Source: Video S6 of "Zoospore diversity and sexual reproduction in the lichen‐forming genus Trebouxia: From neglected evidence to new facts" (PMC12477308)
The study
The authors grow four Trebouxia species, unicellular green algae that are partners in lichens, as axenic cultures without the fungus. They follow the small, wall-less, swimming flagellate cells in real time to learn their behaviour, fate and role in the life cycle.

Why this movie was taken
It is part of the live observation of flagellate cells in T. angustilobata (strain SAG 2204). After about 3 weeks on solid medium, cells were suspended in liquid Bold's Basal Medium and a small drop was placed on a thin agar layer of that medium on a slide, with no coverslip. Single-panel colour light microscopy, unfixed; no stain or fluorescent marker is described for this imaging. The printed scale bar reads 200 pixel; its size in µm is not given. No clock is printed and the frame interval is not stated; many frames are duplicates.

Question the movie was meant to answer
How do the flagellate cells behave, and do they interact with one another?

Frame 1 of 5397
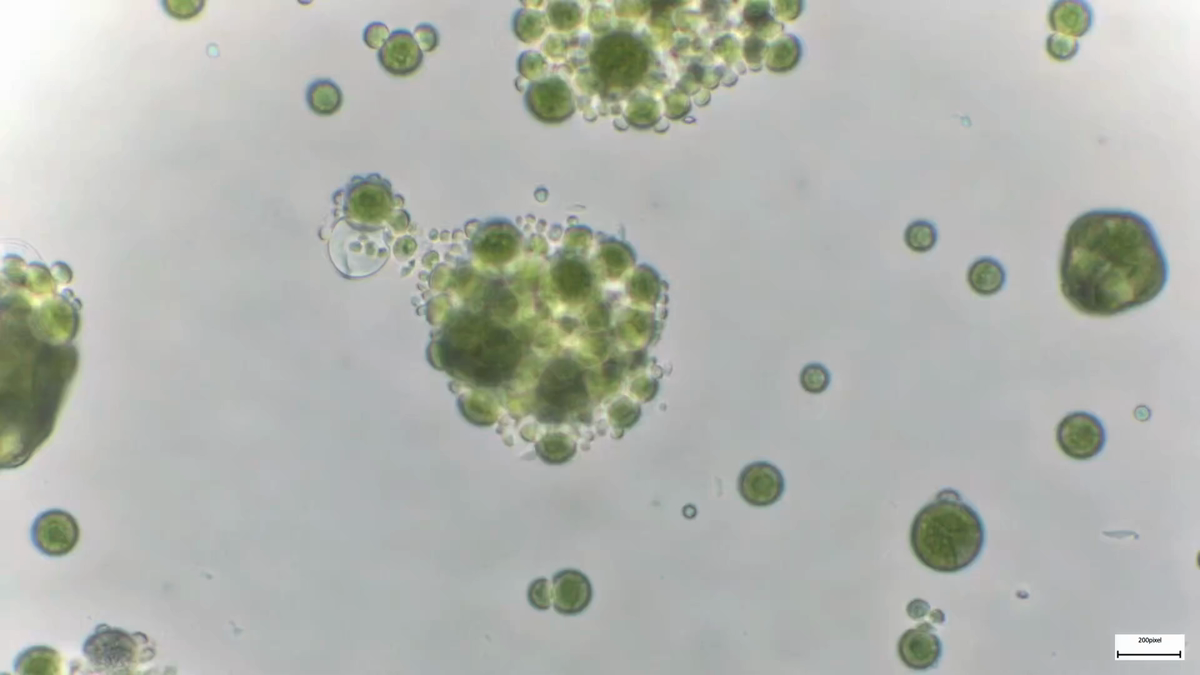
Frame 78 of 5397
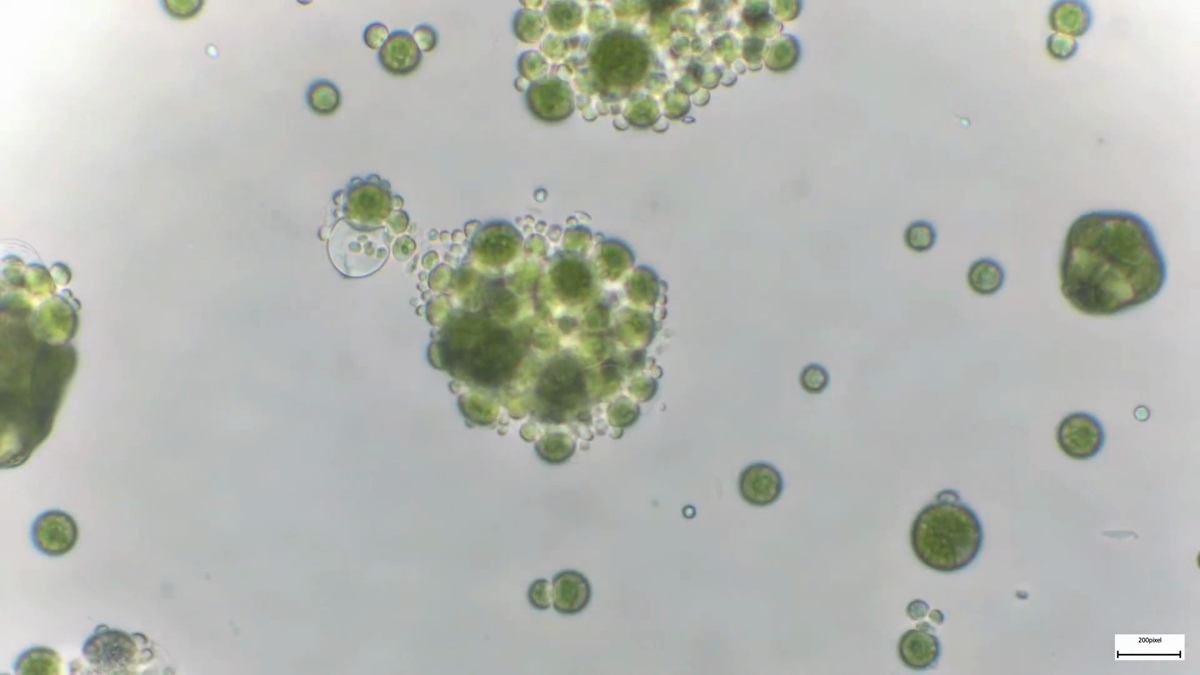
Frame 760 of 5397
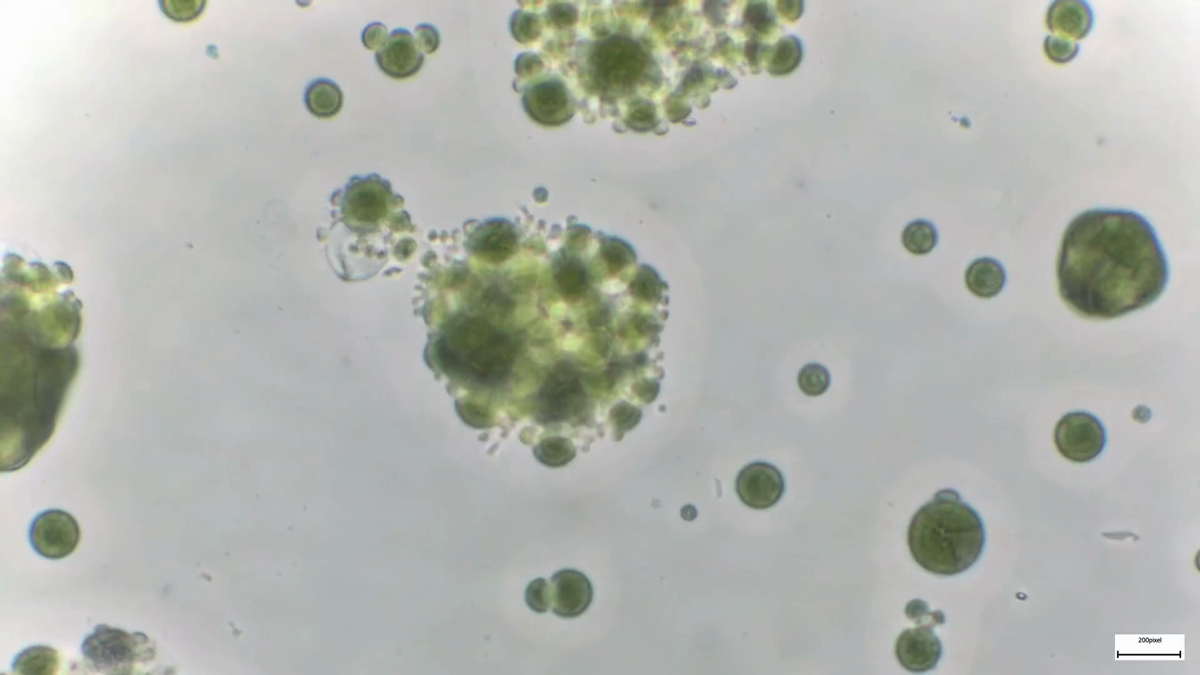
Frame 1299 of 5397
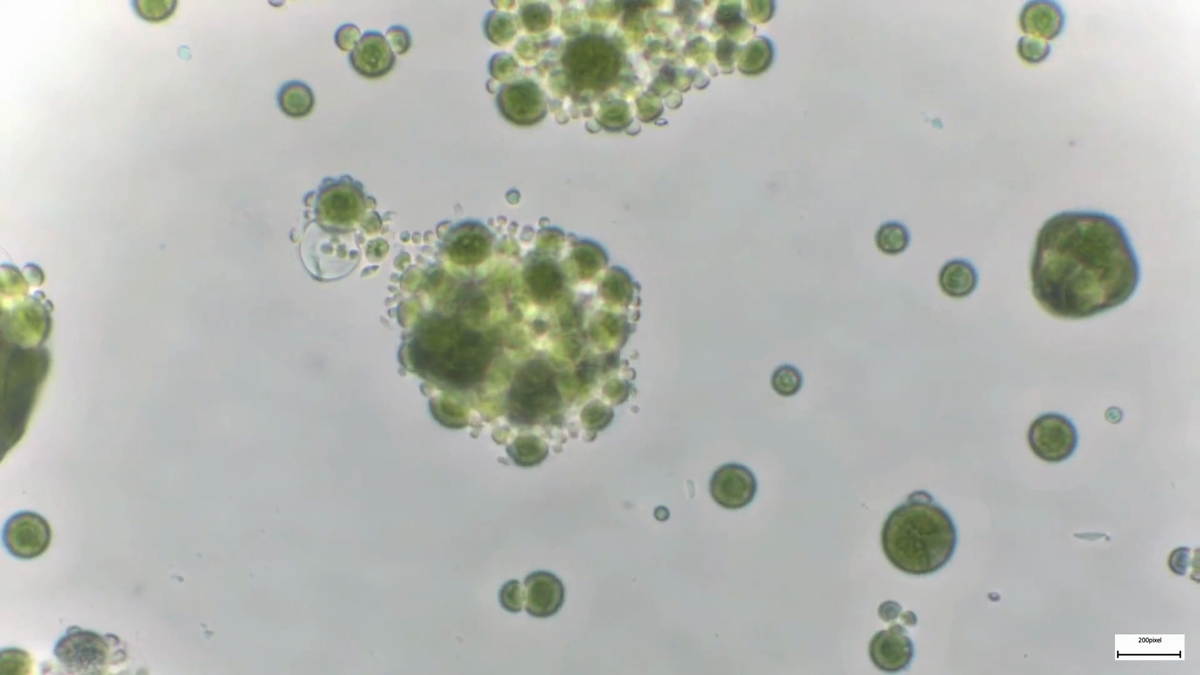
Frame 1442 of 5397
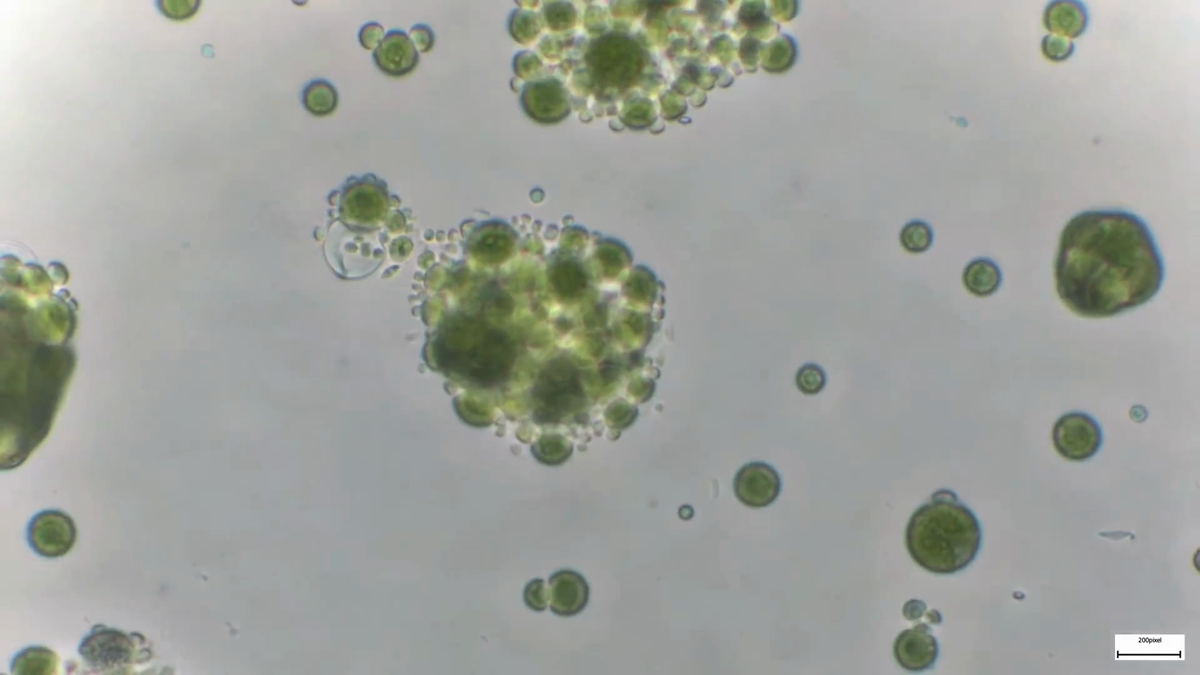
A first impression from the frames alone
A notched two-part spindle turns as one unit, shortens and rounds up: probable gamete pair merging into a zygote. The spindle is notched from frame 1, and both parts swing together in every tilt. It stays elongated until about frame 1600, shortens by frame 1871 and is nearly round by about frame 2400. It stays compact afterwards through many tilts and refocuses, so an end-on view does not explain it. Two gametes joined end to end and merging would look like this. A lone zoospore with a two-lobed chloroplast drawing itself in before settling is the main alternative. First contact was not filmed and flagella are not resolved.

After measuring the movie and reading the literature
Two-lobed alga rounds up; fusion not proven
In a film of a lichen alga, one small body with two dark lobes and a waist rocks as one piece, stays elongated for a bit under a third of the film and then becomes nearly round, which fits the mating-cell fusion that the authors' own caption says this film shows, but neither its size nor its rounding proves that two cells are present.

Trebouxia releases small wall-less swimmers. Some settle alone and become vegetative cells; others may fuse as gametes. The first reader saw a dark, notched spindle between an emptied sporangium and the main colony and proposed two gametes merging.

The decisive tests cannot be run: flagella and nuclei are not resolved, and first contact was not filmed. The size test was run and is inconclusive, so a pair is shown in 0 of 1 bodies.

The shape change is real. After alignment, the body measures about 21 x 8.6 px from frame 200 to about 1400, 17 x 10 px by 1800-2000 and 14 x 11 px by 2200-2400, then stays compact. Refocusing and an end-on view do not explain some 3,000 frames of compact shape. In 67 selected frames its profile has two lobes, a waist and two tapered ends.

Whether it is two cells is open. For a pair: the one elongated T. angustilobata zoospore in the SEM plate has one pointed and one blunt end, whereas this body tapers at both, and it is longer than the median of 374 elongated swimmer detections (18.4 against 13.1 px). Against: those swimmers are faint and blurred, an earlier mask made them larger, and the longest reaches 20.7 px. The aspect ratio is ordinary for one zoospore. Length is flat for over 1,000 frames, without visible merging, and apparent volume is not conserved on rounding. When round, its diameter of 12.6 px exceeds 4 of 4 small settled cells and 3 of 3 unreleased siblings but is below 3 of 3 larger settled cells, so about 1.2 to 1.5 times the small cells' volume rather than twice. The authors, however, found their putative zygote the same size as its neighbours. Single zoospores in Video S1 also shorten after release (by eye), so rounding is not diagnostic. No repeat was followed in 4 other movies; S5 has one similar spindle that blurs before any rounding.

The source settles novelty. This video's caption states a plasmogamic event between T. angustilobata gametes, begun at posterior ends with flagella in opposite directions. The spindle is the clearest candidate I found, but its position is not given and bodies at the lower rim are not excluded.

I commit to an advanced gamete pair at about 50% and a lone settling cell at about 43%. Both are already described by the authors. What is added is a shape course for one body and a caution about reading fusion from size and rounding.

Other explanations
1) A lone elongated zoospore or unfused gamete with a two-lobed chloroplast, settling and rounding: about 43%. For: elongated cells lose their shape as motility drops (paper); single cells shorten in S1 (uncounted); ordinary aspect ratio; rounded size nearer one cell than two; no progressive shortening for over 1,000 frames. Against: two tapered ends, persistent waist, longer than the median swimmer detection. 2) End-on view, focus change or drift: under 3%, contradicted by alignment and about 3,000 frames of compact shape. 3) A doublet released without separating: about 4%; not testable, release was not filmed.

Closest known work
PMC12477308 (source, opened): the same movie, captioned as posterior-end gamete fusion; it gives no shape time course and no position. PMC12835649 (Bio-protocol 2026, opened by keyword passages): the same slide method and species, names gamete fusion as observable and refers to Videos S1-S8; no separate account of this event in the passages read. Gazquez et al. 2024, Ahmadjian 1960 and Waren 1920 were read only as cited in the source, not opened. Left as new: only a length and width course for one body, and the caution that size and rounding do not separate a pair from a single settling cell here.

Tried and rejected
Two earlier segmentations (a check wrong objects, a check no output) were not used. The moving-median swimmer detector merged dark and bright halves of cells and gave larger swimmers (median 15.1 x 9.8 px, 127 detections), which would narrow the size gap to the spindle; it was replaced by the dark-only mask (705 detections, 374 elongated), which probably underestimates them. The truth for swimmers may lie between. The doubling of apparent volume on rounding is treated as a mask and focus effect. Micrometres were not used, as the bar reads 200 pixel. Lower-rim bodies were examined as an alternative site of the captioned fusion without a clear result.

